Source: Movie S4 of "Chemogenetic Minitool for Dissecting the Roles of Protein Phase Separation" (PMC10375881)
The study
The authors build a drug-controlled protein pair, CEL (from cereblon) and ZIF (from Ikaros), which bind each other when lenalidomide is present. One test uses the pair to bring SOScat, the catalytic domain of the Ras activator SOS, to the plasma membrane, where it can switch on Ras and the kinase ERK.

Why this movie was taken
It belongs to the control set for that test. Living cultured cells (HEK293 in the related experiments) receive lenalidomide but lack ZIF, the membrane-anchored partner. Green is ERK-SPARK, a fluorescent ERK activity reporter designed to change from a diffuse signal to bright droplets when ERK is active. SOScat carries a near-infrared tag that is not shown here. Single panel, one green channel; the printed clock runs from 0 to 69 min over 70 frames, about 1 min apart. No scale bar is visible in the frames seen; drug dose for this movie is not stated.

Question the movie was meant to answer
Does the distribution of the ERK reporter change over time when lenalidomide is given to cells without ZIF?

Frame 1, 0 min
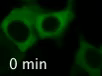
These cells carry a signalling switch with one part missing. Ras sits on the inner face of the plasma membrane, and SOS turns it on by helping it release GDP and take up GTP. Ras-GTP then drives the Raf, MEK and ERK kinase cascade. SOScat free in the cytosol meets Ras only rarely, so concentrating it at the membrane can be enough to start the cascade. Here lenalidomide can occupy CEL, presumably fused to SOScat, but without ZIF there is no membrane anchor to hold it. The movie therefore asks whether the drug, or unanchored SOScat, activates ERK by itself.

ERK-SPARK gives the readout. In the published design, ERK phosphorylates a substrate peptide, which a phosphopeptide-binding domain then captures; multivalent tags turn this pairing into a network that condenses into droplets, and phosphatases can reverse it.

At 0 min the reporter is dispersed: it fills the cytoplasm of three clearly visible cells smoothly, with no bright droplets, as expected when ERK activity is low. The large round nuclei are dark, so the reporter is mostly excluded from them, probably by its assembled size or an export signal, and it reports cytoplasmic ERK activity. Droplets too small for this resolution could be missed.

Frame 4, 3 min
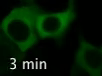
The ERK reporter stays dispersed through the first 3 minutes: in all three cells ERK-SPARK still fills the cytoplasm smoothly, no droplets appear, and the nuclei remain dark. The cell bodies keep their places and contacts. The reporter dims by about a tenth in all three cells together, without gathering into spots, so this is not condensation.

This is what low ERK activity would look like, but 3 minutes is an early test. Lenalidomide must first cross the membrane and reach CEL, Ras must signal through to ERK, and the reporter then needs enough phosphorylated peptide to condense. Those steps can be quick: in the companion movie that does respond, by its file order the cells with ZIF and lenalidomide, the same reporter first forms droplets at 3 min on its clock. The absence of any droplet here is therefore already informative, although whether both clocks start at drug addition is not stated.

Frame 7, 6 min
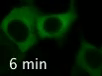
ERK activity still appears to be below the level needed to condense the reporter: ERK-SPARK stays smooth in the cytoplasm of all three cells, with no droplets and no patches of enrichment. Droplet formation is a threshold process, so some phosphorylated peptide could be present without a visible change. Probably phosphatases remove phosphate about as fast as basal ERK adds it, keeping too few cross-links to form a network. The flat signal therefore argues against strong, rapid activation, but not against a weak or slow rise.

The middle cell's nucleus and surrounding cytoplasm shift slightly away from its larger neighbour, which holds its place, so this is probably ordinary cell movement. The reporter moves with the cell and stays evenly spread, giving no sign of a signalling response.

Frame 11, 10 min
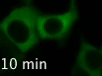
The ERK pathway still shows no sign of activation at 10 min: ERK-SPARK remains dispersed in the cytoplasm of all three cells, and no droplets appear at any point in the interval. In many cell types, growth factors bring ERK near its peak within about 5 to 10 minutes, and the responding companion movie is full of droplets by this time, so a fast, strong response to the drug itself is becoming unlikely. A slower one remains possible.

All three cells brighten by about a tenth at 7 min and then fade back, a step they share and therefore probably imaging. The middle cell's nucleus keeps edging away from its large neighbour, and its reporter grows brighter between the nucleus and the tapering extension. That signal is smooth and grades into the surrounding cytoplasm, so it is probably a thicker part of the cell; condensation would gather the reporter into discrete spots and deplete the cytoplasm around them. Without ZIF, SOScat presumably stays in the cytosol, though its location is not shown here.

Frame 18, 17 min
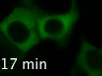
The ERK reporter stays dispersed to 17 min: ERK-SPARK remains smooth in the cytoplasm of all three cells, and no droplets form. The middle cell's brighter region beside its extension persists without sharpening into spots or depleting its surroundings, which supports cell thickness over early condensation. All three cells brighten together around 15 min and fade again, as at 7 min, again without spots.

The cells do change shape. The large cell's nucleus moves gradually away from the broad upper cytoplasm and becomes slightly wider, while that margin draws in and dims relative to the rest of the cell. The middle cell spreads a faint projection from its underside, and the third cell's thin pointed tail goes on fading. Cytoskeletal forces on the nucleus and cell edges probably cause these changes, though a small change in focal plane could contribute. The reporter simply follows the new shapes, so this is not evidence of ERK activation.

The longer flat response makes a direct drug effect on ERK less likely. It also fits untethered SOScat meeting Ras too seldom to raise ERK activity past the reporter's threshold, but these cells alone cannot show that the reporter would respond if ERK were activated.

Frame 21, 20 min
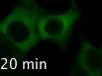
The ERK pathway remains quiet from 17 to 20 min: ERK-SPARK stays smooth in the cytoplasm of all three cells, no droplets form, and the nuclei remain dark. The large cell's drift has largely stopped, with its nucleus and margins holding nearly the same positions. The reporter dims by about a tenth in all three cells, much as it did between 9 and 13 min before recovering at 15. It gathers into no spots, so this is not condensation.

A steady state like this is probably an active balance. Ras GTPase-activating proteins speed the conversion of Ras-GTP back to Ras-GDP, so the occasional Ras molecule switched on by untethered SOScat would soon be switched off, before much signal reached ERK. The frames show only the low reporter output, not Ras itself, and three more flat minutes add little to the case against a slow response.

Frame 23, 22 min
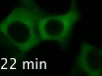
ERK activity stays below the reporter's condensation threshold from 20 to 22 min: ERK-SPARK remains smooth in the cytoplasm of all three cells, with no droplets and dark nuclei. The cells hold their positions and contacts almost unchanged.

The cytoplasm brightens by about 15% at 22 min in all three cells within a single minute, much as it did near 7 and 15 min, so this is probably a recurring imaging change. The dimming at 20 min was therefore probably not a loss of reporter either. ERK-SPARK reports ERK by redistributing: phosphorylation is designed to gather molecules that already fluoresce into droplets, leaving the surrounding cytoplasm dimmer. A uniform brightening without spots is not that response. Two more flat minutes fit unanchored SOScat failing to drive the pathway, but add little new evidence.

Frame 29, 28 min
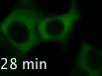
ERK activity remains too low to condense the reporter from 22 to 28 min: ERK-SPARK stays smooth in all three cells, without droplets, and the nuclei stay dark. The reporter dims gradually in all three cells. Condensation could also dim the cytoplasm, but only by collecting the lost signal into bright spots, and none appear. Photobleaching is also unlikely, because similar dimming after 9 and 17 min was recovered; a recurring imaging drift fits better.

The large cell's broad upper margin draws in a little further. The middle cell's nucleus reaches its greatest distance so far from the large nucleus, and its shoulder facing that neighbour becomes more sloped while its faint lower projection narrows and fades. These are probably slow, cytoskeleton-driven adjustments, with focus perhaps contributing to the fading.

By now, drug entry alone is an unlikely reason for the flat response. The result fits lenalidomide failing to recruit SOScat without ZIF, although recruitment itself is not shown.

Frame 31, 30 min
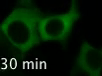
ERK activity remains below the reporter's condensation threshold from 28 to 30 min: ERK-SPARK stays smooth in the cytoplasm of all three cells, no droplets form, and the nuclei remain dark. The cells barely move, apart from small changes at their edges that are close to the flicker between time points.

At 30 min the reporter brightens by about a tenth in all three cells at once, much as it did near 7, 15 and 22 min. New synthesis would be unlikely to raise it everywhere within a minute, and bleached reporter would not normally regain its signal, so an imaging change that recurs about every eight minutes is the better explanation for both the dimming and the recovery. Neither change involved gathering into spots, so total brightness says little about ERK here. The continued dispersal fits SOScat lacking a membrane anchor, but adds little new evidence.

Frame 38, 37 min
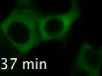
The ERK pathway remains quiet from 30 to 37 min: ERK-SPARK stays smooth in the cytoplasm of all three cells, with no droplets, while the cells slowly adjust their shape. The large cell's lower corner changes from a point with a faint trailing thread to a blunter, rounded edge, and its broad upper margin dims and draws in further. The cell has probably let go of a thin attachment or pulled it in by actomyosin tension, though focus drift could also hide so thin a process. The reporter fills the rounded corner evenly, so this is not condensation.

Lenalidomide works as a molecular glue: bound to cereblon, it helps form a surface that zinc fingers such as ZIF can grip. Without ZIF, drug-bound CEL lacks its engineered membrane partner. Any native zinc-finger protein it captured would probably not hold SOScat beside Ras, which fits the continued low reporter output.

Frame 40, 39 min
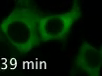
ERK activity remains below the reporter's condensation threshold from 37 to 39 min: ERK-SPARK stays smooth in the cytoplasm of all three cells, with no droplets. The nuclei remain dark, so the reporter is still kept out of them. At 38 min all three cells brighten by about a tenth, the fifth step of this kind about eight minutes apart, and again the added signal is spread evenly.

Along with that step, the middle cell's rim of reporter on the side facing its large neighbour looks slightly thicker, while its nucleus hardly changes width. The cell may be making a small shape adjustment, but the shared brightening or a different focal slice through a rounded nucleus could look the same. The rim is continuous rather than broken into spots, so it does not suggest condensation.

The large cell's lower corner still grades into a faint haze, so my earlier suggestion that it had let go of a thin attachment was too strong; the process may simply have thinned or left focus. Two more quiet minutes fit the missing anchor but add little.

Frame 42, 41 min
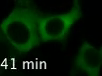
ERK activity remains below the reporter's condensation threshold from 39 to 41 min: ERK-SPARK stays smooth in the cytoplasm of all three cells, with no droplets and dark nuclei.

The large cell's nucleus extends slightly toward the free edge away from its neighbour and looks more oval, leaving a thinner rim of cytoplasm there, while the cell's lower corner becomes a little blunter. The cytoskeleton pulls on the nucleus through protein bridges in the nuclear envelope, so a small change in actomyosin or microtubule force could shift or reshape it. A different focal slice through a tilted nucleus could look much the same.

The middle cell's brightest region lies slightly closer to its extension but still grades smoothly into its surroundings, so it is probably following cell thickness rather than ERK. These adjustments give no sign of signalling, and the quiet reporter still fits SOScat having no membrane anchor.

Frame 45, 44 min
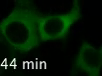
ERK activity remains below the reporter's condensation threshold from 41 to 44 min: ERK-SPARK stays smooth in the cytoplasm of all three cells, with no droplets and dark nuclei. The signal dims slightly in all three cells, again without gathering into spots.

The nuclei are what move. The large cell's nucleus continues toward the free edge away from its neighbour and looks rounder than at 41 min, leaving a thin rim of cytoplasm there. The middle cell's nucleus stretches toward the large cell, mainly in the last minute, and the rim on that side thins, undoing much of the thickening seen at 39 min. Such back-and-forth changes suggest nuclei shifting or rotating under fluctuating cytoskeletal forces, or a slightly different focal slice, rather than a lasting change in cell shape.

ERK can influence cell contractility and movement, but motion without reporter condensation gives no reason to invoke it here. The quiet output still fits SOScat lacking its membrane anchor.

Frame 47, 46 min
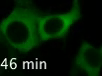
ERK activity remains below the reporter's condensation threshold from 44 to 46 min: ERK-SPARK stays smooth in the cytoplasm of all three cells, with no droplets and dark nuclei. The reporter brightens by about a quarter in all three cells between 45 and 46 min, the largest of the steps that recur about every eight minutes. The unresponsive cells of a companion movie brighten at nearly the same clock times, so the rhythm belongs to the imaging rather than to cell signalling.

The large cell's nucleus stays close to the free edge it approached by 44 min and draws back only slightly, so most of that shift was probably real movement and not part of the brightness step.

In other work, SOS binds Ras at a second, allosteric site as well as its catalytic one. Whether Ras-GTP there gives positive feedback is debated: studies of full-length SOS trace the feedback to release of autoinhibition at the membrane (PMC11480760). Without ZIF, SOScat probably seldom works at the membrane for long, which fits the quiet reporter.

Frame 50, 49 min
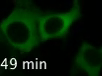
ERK activity stays below the reporter's condensation threshold from 46 to 49 min: ERK-SPARK remains smooth in the cytoplasm of all three cells, with no droplets and dark nuclei. The reporter dims in all three cells, mainly between 47 and 48 min, without gathering into spots. This follows the jump at 46 min as earlier dimming followed earlier jumps, so it is probably imaging-related rather than loss of reporter.

The large cell's nucleus drifts gradually back from the free edge toward its neighbour, while the middle cell's nucleus becomes slightly rounder and its lower corner near the large cell fades. Such slow to-and-fro shifts probably reflect fluctuating cytoskeletal forces, though focus could contribute.

Negative feedback could in principle keep ERK output low. In other work, ERK acts back on SOS through its kinase RSK2, but a membrane-recruited SOS catalytic domain bypasses that loop (PMC9189677). With no earlier burst of droplets either, the simpler reading is that unanchored SOScat never drove the pathway strongly.

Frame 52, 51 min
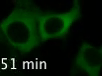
ERK activity stays below the reporter's condensation threshold from 49 to 51 min: ERK-SPARK remains smooth in the cytoplasm of all three cells, with no droplets and dark nuclei. The large cell's lower corner softens and its faint haze fades, almost entirely in the last minute, while the other cell edges hold nearly still. The cell may be drawing in a thin margin there, but a focus or video-encoding step could look the same. The reporter does not gather into spots as the corner dims.

In full-length SOS, lipid-binding domains and a proline-rich tail that binds the adaptor Grb2 help bring the protein to the membrane when receptors are active. A catalytic-domain construct should lack these, so even background receptor signalling would probably not recruit SOScat efficiently. That makes ZIF the main intended route to the membrane, and its absence fits the quiet reporter, although these frames do not show where SOScat is.

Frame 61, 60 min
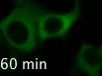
ERK activity stays below the reporter's condensation threshold from 51 to 60 min: ERK-SPARK remains smooth in the cytoplasm of all three cells, with no droplets and dark nuclei. The large cell's nucleus returns toward the free edge and becomes slightly longer toward the lower corner, while the corner grows rounder. A thin, dim sheet of cytoplasm spreads from this cell's upper side toward the middle cell. The middle cell's extension dims while the cytoplasm at the nucleus end of it stays bright, and the middle cell as a whole becomes brighter relative to its large neighbour. The cytoskeleton is probably reshaping both cells, changing where the cytoplasm is thick, though focus could contribute. No spots form in either.

The large cell's corner is well defined again by 53 min, so its fading at 51 min was probably imaging rather than retraction.

In other work, lenalidomide also binds the cell's own cereblon and directs proteins such as casein kinase 1α for degradation, usually over hours. Any such effect here has not detectably raised ERK output within an hour, but later effects remain untested.

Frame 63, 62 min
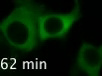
ERK activity stays below the reporter's condensation threshold from 60 to 62 min: ERK-SPARK remains smooth in the cytoplasm of all three cells, with no condensation and dark nuclei. The middle cell's cytoplasm brightens along the side facing its large neighbour, beginning by 61 min, before most of the shared brightness step at 62 min. Part of this change is therefore probably a real local thickening of the cell. The brighter rim is continuous, so it is not condensation. Both nuclei also look slightly rounder, nearly all within the last minute, so that change may be partly imaging. A very faint speck appears in the thin margin above the cell contact at 62 min; it is hardly brighter than its surroundings, so I do not count it as a reporter droplet.

In other work, Raf must pair with another Raf at the membrane to become fully active, which favours many Ras-GTP molecules close together. Unanchored SOScat would probably produce only scattered Ras-GTP, too sparse to drive Raf well, which would fit the quiet reporter, though neither Ras nor Raf is seen here.

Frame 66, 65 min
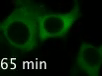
ERK activity stays below the reporter's condensation threshold from 62 to 65 min: ERK-SPARK remains smooth in the cytoplasm of all three cells, with no condensation and dark nuclei. The large cell's nucleus shifts back toward its neighbour, mostly by 64 min: both its sides move the same way, thinning the cytoplasm ahead of it and thickening the rim at the free edge. This repeats the to-and-fro movement seen between 41 and 51 min, so fluctuating cytoskeletal forces are a likely cause. The reporter dims in all three cells over the same minutes, as it has after each earlier brightness step, so focus may add a little. The middle cell stays brighter relative to the large cell, so its gain at 62 min was not only a passing step.

The quiet baseline also bears on leakiness. Abundant cytosolic SOScat could in principle meet Ras often enough to activate some of it without an anchor. If these cells express SOScat well, which is not shown here, that background activity is evidently too weak to condense the reporter within 65 min.

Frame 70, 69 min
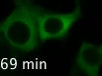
The movie ends with ERK activity still below the reporter's condensation threshold: from 65 to 69 min ERK-SPARK stays smooth in the cytoplasm of all three cells, with no droplets and dark nuclei. The large cell's nucleus continues slightly toward its neighbour and becomes rounder. The middle cell's nucleus settles away from its upper side, where the cytoplasm thickens, and becomes slightly shorter. Cytoskeletal forces may be shifting or tilting both, though a different focal slice could look similar. At 69 min all three cells brighten together by about a tenth, the last of the recurring imaging steps, and the added signal is smooth, so it does not suggest condensation.

Across 69 min, then, these cells shift their nuclei and edges but never condense the reporter. If this is the lenalidomide movie, as its file order indicates, the drug without ZIF causes no visible ERK response, as expected if SOScat needs an anchor to activate Ras efficiently. The companion movie assigned to ZIF plus lenalidomide shows the same reporter forming droplets within 3 min, so the reporter can respond in sibling cells. These frames alone could equally be the vehicle control, and they show neither SOScat's location nor a response in these particular cells.

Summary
Ras sits at the plasma membrane and drives ERK through Raf and MEK once SOS loads it with GTP. Lenalidomide should join CEL, presumably fused to SOScat, to membrane-anchored ZIF. Without ZIF, SOScat should stay largely unanchored and meet Ras too rarely to raise ERK activity much. ERK-SPARK reports that output by condensing into droplets when ERK phosphorylates it.

From 0 to 69 min, ERK-SPARK stays smooth in the cytoplasm of all three clearly visible cells and largely excluded from their nuclei, with no droplets. The cells still move: the middle cell's nucleus shifts away from the large cell's, by about a quarter of its own length at 28 min, and then drifts partly back; the large cell's nucleus moves to and fro by a few percent of its width; and its pointed lower corner is blunter by 39 min and broadly rounded by 69 min. The middle cell spreads and then loses a faint lower projection, and the third cell's pointed tail fades by about 22 min. The reporter follows these shapes without gathering into spots. Brightness steps of roughly 10 to 25%, about eight minutes apart, occur in all three cells together and at nearly the same clock times in another, unresponsive movie, so they come from imaging rather than signalling. ERK activity therefore remains below the reporter's visible condensation threshold.

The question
No: the reporter does not redistribute from dispersed to droplets. ERK-SPARK is smooth at 0, 20, 39, 49 and 69 min and in all the frames between them. A faint speck in a thin margin from 62 min is hardly above its surroundings. The changes in the reporter's pattern follow cell shape and nuclear position.

The movie answers this clearly for these few cells, within its resolution. The companion movie assigned to ZIF plus lenalidomide shows the same reporter forming obvious droplets by 3 min and keeping them to 69 min, so droplets like those would have been seen here. Together the pair supports the wider claim that SOScat needs ZIF. Two limits remain: this clip is told from the vehicle control only by file order, and neither SOScat's expression nor its location is shown in these cells. A growth-factor stimulus at the end would have shown that their own reporter could respond.

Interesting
The large cell rounds its lower corner and loses about a fifth of its reporter brightness by 69 min, while the middle and third cells hold theirs. General photobleaching is therefore an unlikely cause. The cell may be spreading thinner, and a dim sheet of cytoplasm does spread from its upper side after 51 min. I am fairly sure of the rounding but unsure of the cause of the dimming, since local focus could contribute. Z-stacks with a membrane dye and an inert fluorescent protein would separate thickness from reporter loss.

Both well-seen nuclei move back and forth while ERK output stays low, so this movement probably does not need strong ERK activation. I am confident they move in the image, but not whether they are pulled or carried with the whole cell. Tracking nuclei with a DNA dye, with and without myosin or microtubule inhibitors, would test this.

The reporter stays out of the nucleus throughout, so it could miss ERK activity there. The exclusion is clear; whether size or export causes it is a guess. Blocking export with leptomycin B would test the cause, and a nucleus-targeted ERK sensor would show whether activity is missed.

